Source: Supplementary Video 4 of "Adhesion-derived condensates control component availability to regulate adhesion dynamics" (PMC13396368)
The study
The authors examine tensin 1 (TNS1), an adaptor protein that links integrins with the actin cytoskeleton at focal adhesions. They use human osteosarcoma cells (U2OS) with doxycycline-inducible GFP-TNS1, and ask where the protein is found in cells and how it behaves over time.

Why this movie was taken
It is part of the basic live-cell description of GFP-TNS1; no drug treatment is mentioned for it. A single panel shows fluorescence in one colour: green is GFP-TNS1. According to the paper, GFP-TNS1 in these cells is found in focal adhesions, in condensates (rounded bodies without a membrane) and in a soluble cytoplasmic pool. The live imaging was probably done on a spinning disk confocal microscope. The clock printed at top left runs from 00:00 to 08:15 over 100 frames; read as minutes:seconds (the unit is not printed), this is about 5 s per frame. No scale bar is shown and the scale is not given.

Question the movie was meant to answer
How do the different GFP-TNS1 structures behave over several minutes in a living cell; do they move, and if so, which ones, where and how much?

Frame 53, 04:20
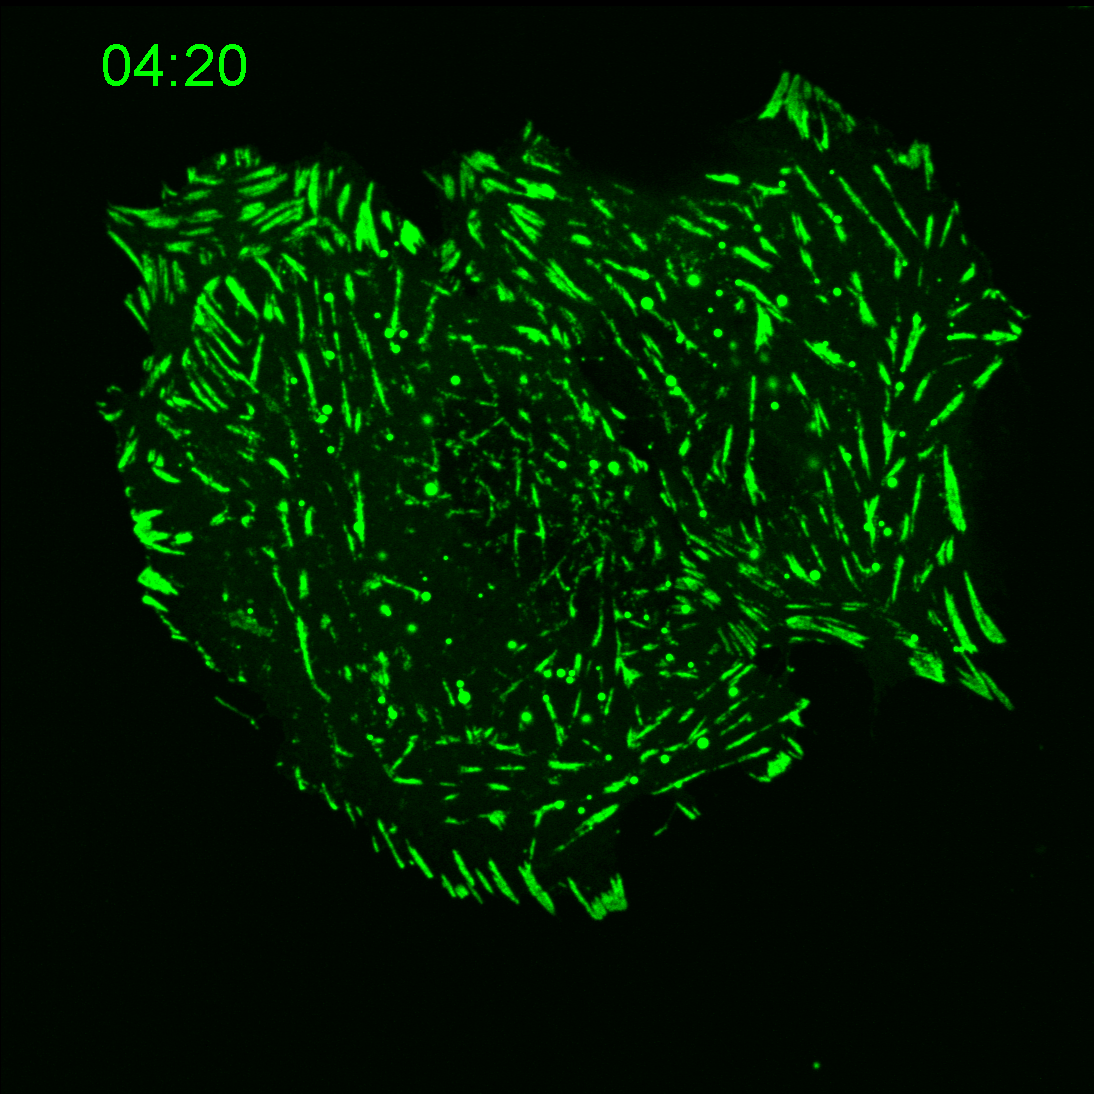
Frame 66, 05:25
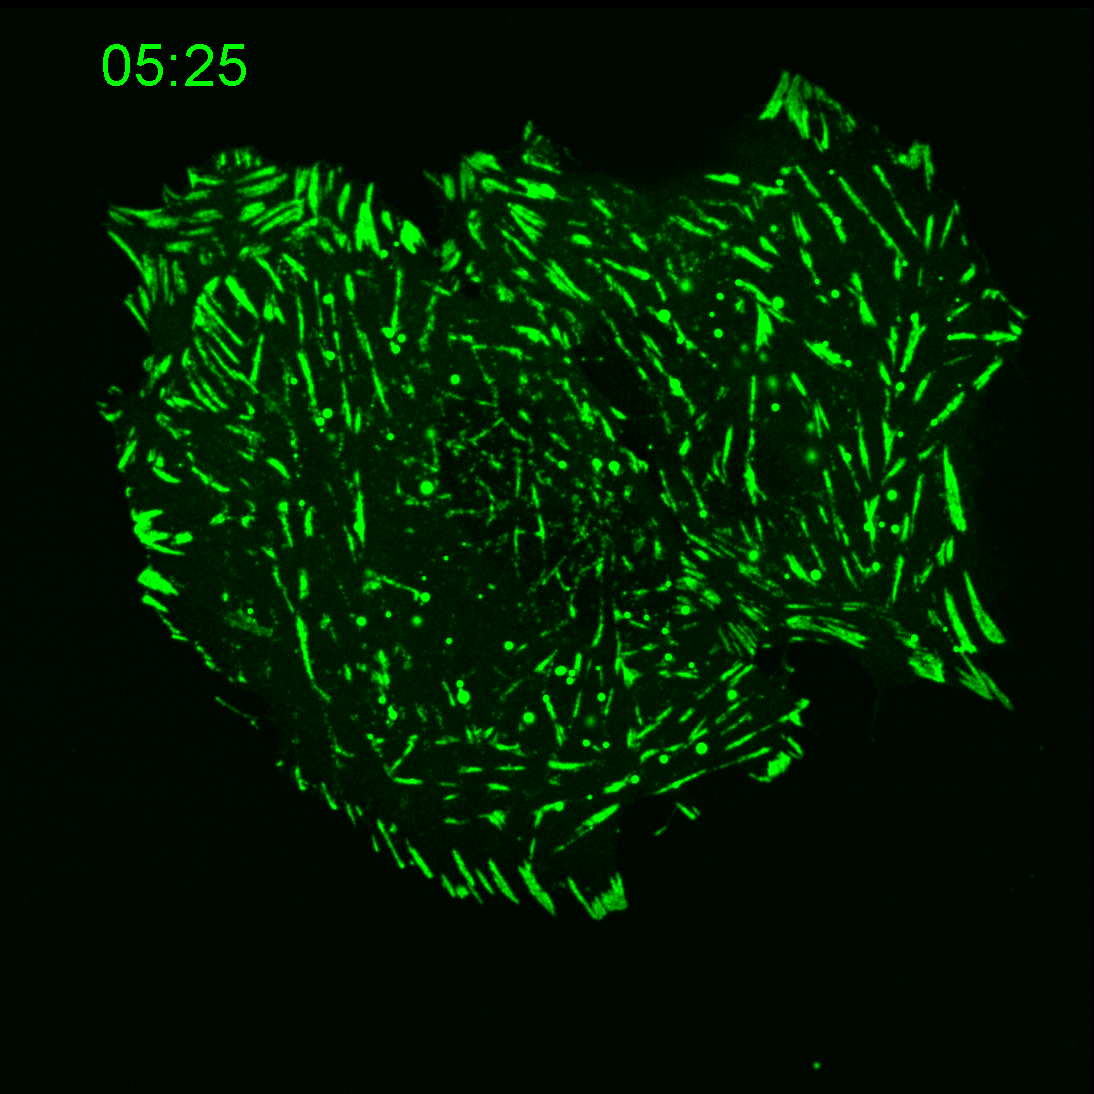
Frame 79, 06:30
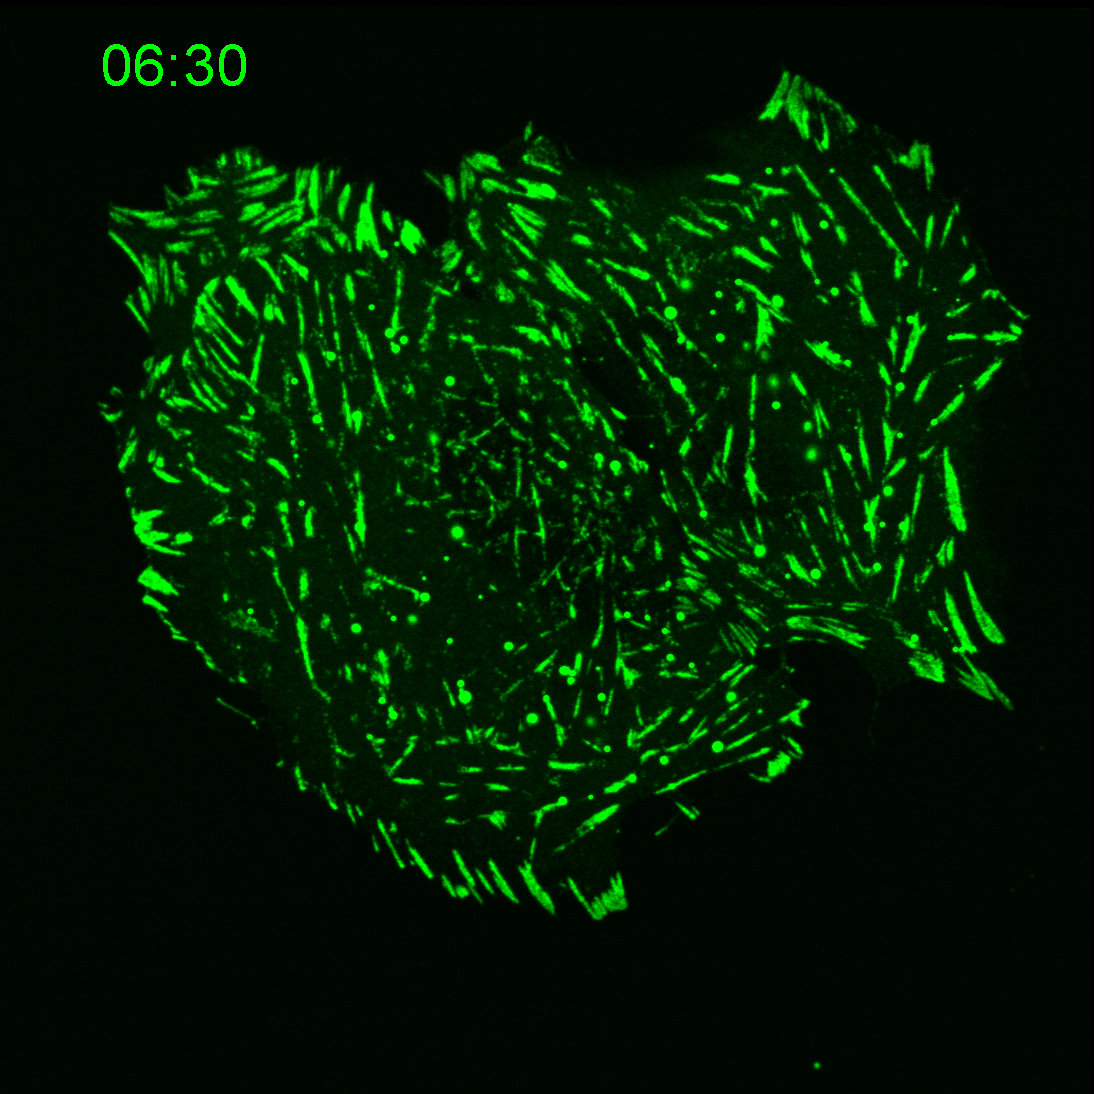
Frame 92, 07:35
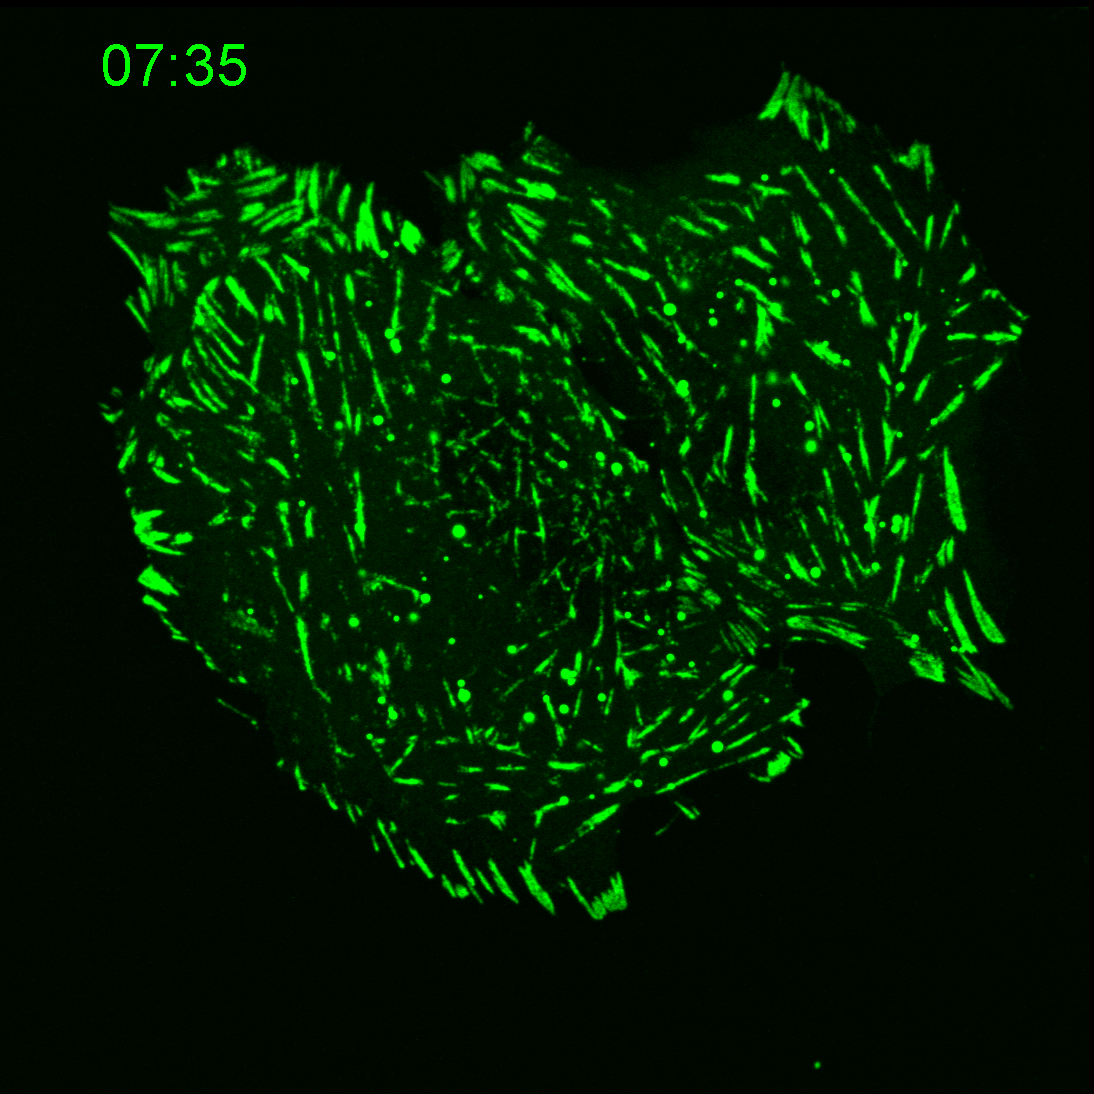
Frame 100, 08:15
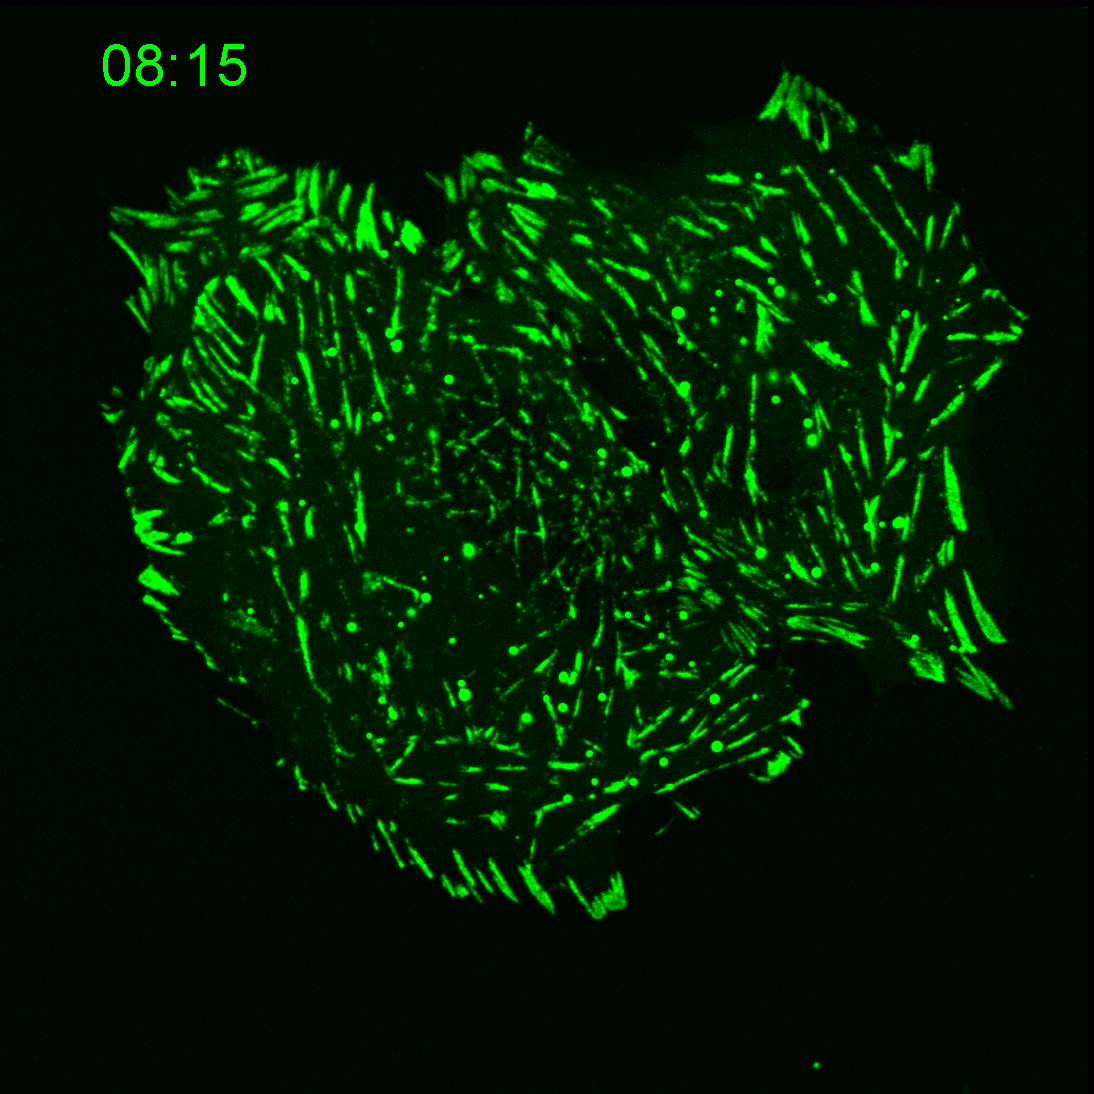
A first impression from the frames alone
Two separate condensates on the left side may step inward at the same times. The notes treat each run as independent. In the sampled frames, both bodies advance toward the cell centre between about 06:20 and 06:35. Both then barely move until about 07:30, and both advance again by about 07:45. They lie many diameters apart, and the adhesions between them stay fixed. If real, the coincidence suggests a shared regional force, such as a pulse of actomyosin contraction or a cytoplasmic displacement, rather than private pushes. Two coincidences in two tracks could be chance, so confidence is low to moderate.

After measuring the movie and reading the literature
Two droplets' matched steps are not truly simultaneous
Two protein droplets that seemed to lurch toward the cell centre together actually start 10–15 seconds apart and swap which goes first in two of two episodes, although a looser shared spell of restlessness on that side of the cell could not be ruled out.

Could not be tested: what pushes the condensates. There is one GFP channel and one cell, and Supplementary Fig. 1D–F, which shows this experiment, was unavailable.

GFP-TNS1 adhesions stay fixed while some round condensates move. The first reader, seeing frames about 15 s apart, saw two condensates on the left advance around 06:20–06:35, pause, and advance again by 07:45, and proposed a shared regional force.

Both advances are real. The large condensate (A) and the smaller (B), about ten A-diameters apart, each move several pixels or more inward in those windows while static spots nearby move less than half a pixel.

Read at every frame, they are not simultaneous in 2 of 2 episodes. A makes its main jump in frames 75–77, mostly before 06:20, while B still sits on an adhesion plaque; B crosses in 77–81. In the second episode B goes first, in 91–93, and A follows in 93–95. Directions differ by 35° and 72°. A common pulse should move both at once or with a fixed delay; neither is seen. The pattern as sampled is also easy to get: 47 of 89 time-shifted versions of the pair show it. Across 230 pairs there is no coupling of step size or direction after slow trends are removed, and 220 other pairs coincide as often as expected. B's former neighbour moves during the pause. Injected 4 px shared bursts were detected, 2 px bursts were not. Videos 1 and 2, at 10 s spacing, give nulls with 7 and 9 tracks.

Three results go against full independence. Large A and B steps cluster within two frames (14 of 18 against 5.4 expected; late part 12 of 13 against 7.2, p 0.06). Five of six left-side bodies are livelier in frames 68–81, quieter in 82–91 and livelier again later, though I chose the windows afterwards and the pair test is not significant (p 0.16–0.27). Elsewhere in the cell, activity shares a slow trend over the whole movie (r 0.11–0.17), not within frames 61–100.

The paper states that condensates away from adhesions move, citing this movie. Confined condensates with occasional jumps are known for DCP1A bodies, where the jumps need microtubules. My reading, at about 60%, is independent hops made to look simultaneous by sparse sampling. A slow regional change in agitation (28%) remains open; a synchronising pulse is unlikely (8%).

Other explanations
Slow shared rise and fall of agitation on the left side, without timed steps: about 28%. For: the clustering and the 5 of 6 pattern above. Against: mean pair correlation of smoothed activity on the left is not above shifted tracks (15 pairs, r 0.06–0.10, p 0.16–0.27; without the A–B pair p 0.23–0.42; without A and B, 6 pairs, r −0.11 to −0.18), though six bodies give little power. The same test does see slow shared change elsewhere in the cell over the whole movie (135 pairs, r 0.11–0.17, p ≤ 0.003), not in frames 61–100 (p 0.24–0.34). That weak slow trend elsewhere is itself evidence that activity is not fully independent; its cause (biology, tracking quality) is unknown.

Shared regional pulse that times the steps (actomyosin or bulk displacement): about 8%. For: both advances have inward components; body 575 moved about 10 px downward in 75→77 together with A. Against: swapped order, different directions, 508 and 525 nearly still and 547 moving outward by 6 px in 75→81, fixed adhesions.

Travelling push with fixed delay: about 3%. Raw lag profile is highest at −3 (r 0.54, B first), opposite to the first episode; detrended r 0.13.

Stage, focus or frame artefact: about 1%.

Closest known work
Nearest opened: PMC12262303: DCP1A hyperosmotic condensates are confined, with about 2% of steps in directional jumps that need microtubules, not actin. Same: rest and jump. Different: other condensate, other stress; the passages read do not compare timing between condensates.
PMC13396368 (source, opened): condensates away from adhesions move; no timing analysis in passages read.
PMC10541124 (opened): actomyosin activity dominates synthetic droplet diffusivity; single-droplet measure.
PMC12201949 (opened): p130Cas droplets leave adhesions, move, sometimes return.
PMC12637021 (opened): tensin3 condensates released from adhesions and fusing.
PMC2737638 (not opened, abstract only): thermal rather than myosin forces move submicron particles.
Left as new: nothing established; only the untested possibility of a loose regional activity rhythm.

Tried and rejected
First tracks of A and B failed in places (a check crashed; a check lost A at its 29.5 px jump and misplaced B at frame 70); A was re-segmented over 100 frames and B corrected. Raw A–B correlation (r 0.28, p 0.03; log r 0.29, p 0.01) falls to 0.07 after detrending and correction (p 0.24), but coincidence of large steps did not disappear. Population activity excluding A and B was not raised in 75–81 or 91–95. Raw positive pair correlations in Videos 6 and 7 were mostly whole-field motion. My first draft put a shared activity at 12% and independence at 80%; the added tests moved these to 28% and 60%. Supplementary file 1 was tried and is unavailable.

